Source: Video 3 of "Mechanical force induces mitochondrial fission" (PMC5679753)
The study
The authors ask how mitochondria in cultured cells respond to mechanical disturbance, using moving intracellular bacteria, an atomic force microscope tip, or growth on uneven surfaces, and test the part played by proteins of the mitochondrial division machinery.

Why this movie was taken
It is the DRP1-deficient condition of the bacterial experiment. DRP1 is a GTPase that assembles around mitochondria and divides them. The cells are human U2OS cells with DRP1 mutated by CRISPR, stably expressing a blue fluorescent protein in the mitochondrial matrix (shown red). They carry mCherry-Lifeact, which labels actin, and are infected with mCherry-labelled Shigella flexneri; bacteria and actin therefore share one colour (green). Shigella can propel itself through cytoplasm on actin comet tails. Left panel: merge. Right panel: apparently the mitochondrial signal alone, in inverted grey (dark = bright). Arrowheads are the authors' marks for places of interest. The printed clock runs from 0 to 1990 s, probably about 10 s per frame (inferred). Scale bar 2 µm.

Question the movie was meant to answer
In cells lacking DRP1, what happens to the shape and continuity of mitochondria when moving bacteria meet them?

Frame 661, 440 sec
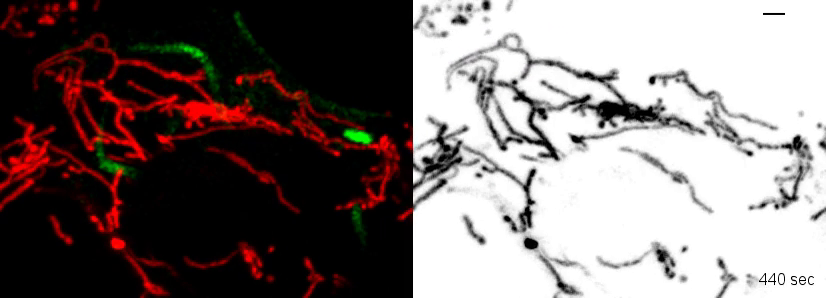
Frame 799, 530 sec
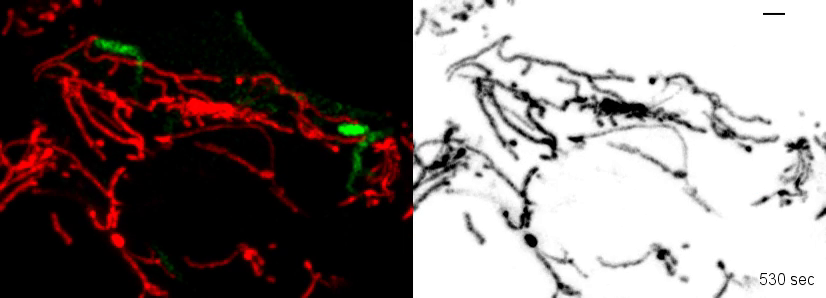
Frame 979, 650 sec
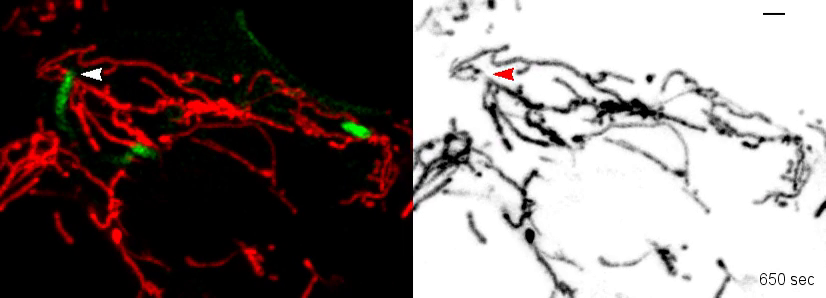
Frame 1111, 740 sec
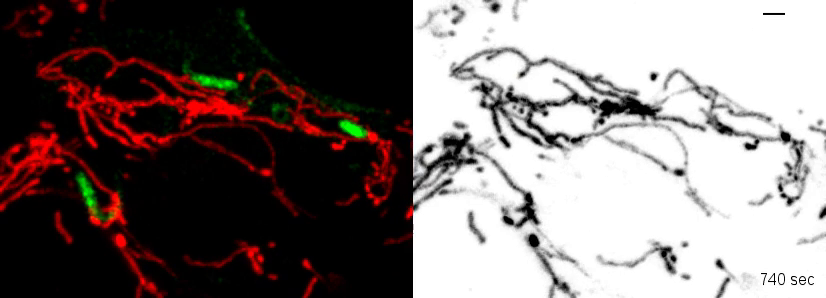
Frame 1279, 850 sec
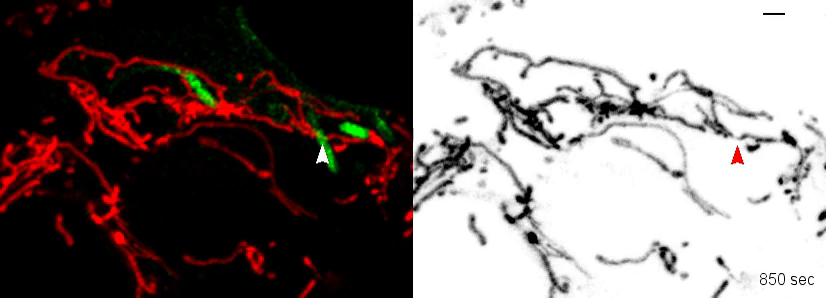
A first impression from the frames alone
A bulb-like tubule end becomes an isolated, nearly immobile mitochondrial body for over 10 minutes. Seen: at 390-450 s a round matrix-positive body sits at or against the end of the far crest tubule. By 620 s the crest has looped away and the body stands alone. It is still at nearly the same place around 1250-1310 s. The sampled frames show no tail on it at 620-650 s. The notes do not mention it. Inference: this could be a longer-lived separation than the marked gaps, made by pinching or detachment of a terminal bulb without normal DRP1. Its immobility suggests tethering, perhaps to ER or actin. It may instead have been separate from the start and only touching, or be joined by a tubule too thin to show matrix.

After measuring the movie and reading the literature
Still mitochondrial dot was separate from the start
A small round mitochondrial body that seemed to break off the end of a tubule was already a distinct dot beside it in the first frames, and the tubule touched it repeatedly and later moved away.

The question was whether a mitochondrial tubule in a DRP1-deficient cell loses its bulb-shaped end, leaving a lone body. DRP1 normally cuts mitochondria, so this would bear on the paper's claim that mitochondria here stay connected. The decisive test, a membrane label or photobleaching, is not available; only matrix is seen, in one body of one cell.

The body exists. It is a matrix-filled dot about 0.6 µm across, in both panels. From 560 to 990 s the strongest grey level linking it to the 'crest' tubule is 0-8 of 255, with no neck at x5 gain in the frames checked, 560-620 s. It moves 0.13-0.18 µm rms per axis in 600 s windows.

The proposed history is not supported. The first reader began at 390 s. At 0 s the dot is already distinct beside the hooked crest end. From 0 to 460 s the valley between them is under half the dot's peak in 44 of 47 time points. The same ratio along the continuous crest, my positive control, is under half in 0 of 47. At 30-40 s the crest end shifts and the dot stays.

Some measurements go the other way. In 7 of 47 early time points the valley is as high as the crest's own weakest link, including 420 and 460 s, and it falls from 101 to 29 between 460 and 470 s. A brief fusion and re-separation is possible. But a passing contact by another tubule at 680 s gives 101 as well and is gone within about 20 s, so this value does not show fusion. An actin comet is nearby at 440-480 s; any role is untested.

Lone round bodies are not special to this condition. Wild-type Video 1 has them through the movie; of three tracked, one was as still as this dot and two moved more. Stillness does not show a tether. The dot later dims to about 55 grey levels by 1700 s while the crest stays bright until 1740 s, then dips at 1800 s. Matrix loss and focus change both remain open.

The paper's legend marks one DRP1-independent fission at 860 s, on another tubule. Figure 1C shows this cell but magnifies other sites; the blot shows no visible DRP1 in this line. Figure 5 shows matrix-poor tubules in DRP1-depleted cells overexpressing MFF, which keeps a hidden link possible. PMC5056443 and PMC7993880 are only loosely similar.

Conclusion: the dot and its stillness are real; conversion of a tubule end into it is not shown.

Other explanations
1. Brief fusion at about 420-460 s, then re-separation by 470 s: about 15%. For: valley 101-110, then 29 in one 10 s step, and the crest's own weakest link is no higher at 420 and 460 s; an actin comet lies nearby at 440-480 s. Against: a passing arch contact gives 101 too; no neck drawn out. 
2. A matrix-poor thin tubule joins them throughout, or a membrane-level split follows: about 10%. For: the paper shows matrix-poor tubules in DRP1-depleted cells near Shigella (Fig. 5C,D) and matrix-free, membrane-positive segments with high GFP-MFF (Fig. 5G,H); it says tubules stayed connected despite strong matrix loss. Against: those examples overexpress GFP-MFF, absent here; no faint link at x5 gain; the dot does not follow the crest. Needs a membrane marker. 
3. Pinching of a terminal bulb that was one continuous matrix body until 390-620 s: about 3%. Against: distinct at 0 s and in 44 of 47 early time points. 
4. Tether to ER or actin: cannot tell; it is a question about stillness, compatible with each of the above. No ER label; 1 of 3 wild-type bodies is as still. 
5. Artefact of repeated frames or display: rejected; each time point is repeated about three times in the kept frames, but the dot is in both panels.

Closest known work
PMC5679753 (passages and figures opened), nearest: same movie, one DRP1-independent fission at 860 s elsewhere, leftover AFM fission in DRP1-deficient cells (10 of 41). The dot is not described; nothing of biological weight is left as new. 
PMC5056443 (passages opened): with dominant-negative Drp1-K38A, actin assembly on mitochondria no longer gives robust fission, only a modest change in number. Same: residual change with little Drp1 activity. Differs: HeLa, no bacteria, no single-body history. 
PMC7993880 (passages opened): stable swollen mito-bulbs in A549 cells. Same: lasting round bodies. Differs: nucleoid-clustered swellings, another line; nucleoids are not imaged here. 
PMC6286342 (abstract opening only): Drp1 constricts and severs membranes. Background.

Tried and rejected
First automatic tracker jumped to the neighbouring tubule; its numbers were dropped and the dot re-tracked with waypoints. Two reference tracks in the main movie failed (a bacterium track slid off; the lower-left bulb jittered between pixels), so stillness has no within-movie reference. Late dimming by whole-image bleaching: rejected, since the neighbouring crest stays bright at 1640-1740 s, though bleach correction may have been applied. Late dimming as matrix loss or mitophagy: not accepted, because the crest also dips at 1800 s and local focus change remains open. Values near 1150 s are hidden by an arrowhead. My earlier claim that wild-type dots are equally still was too wide: it holds for 1 of 3 tracked.

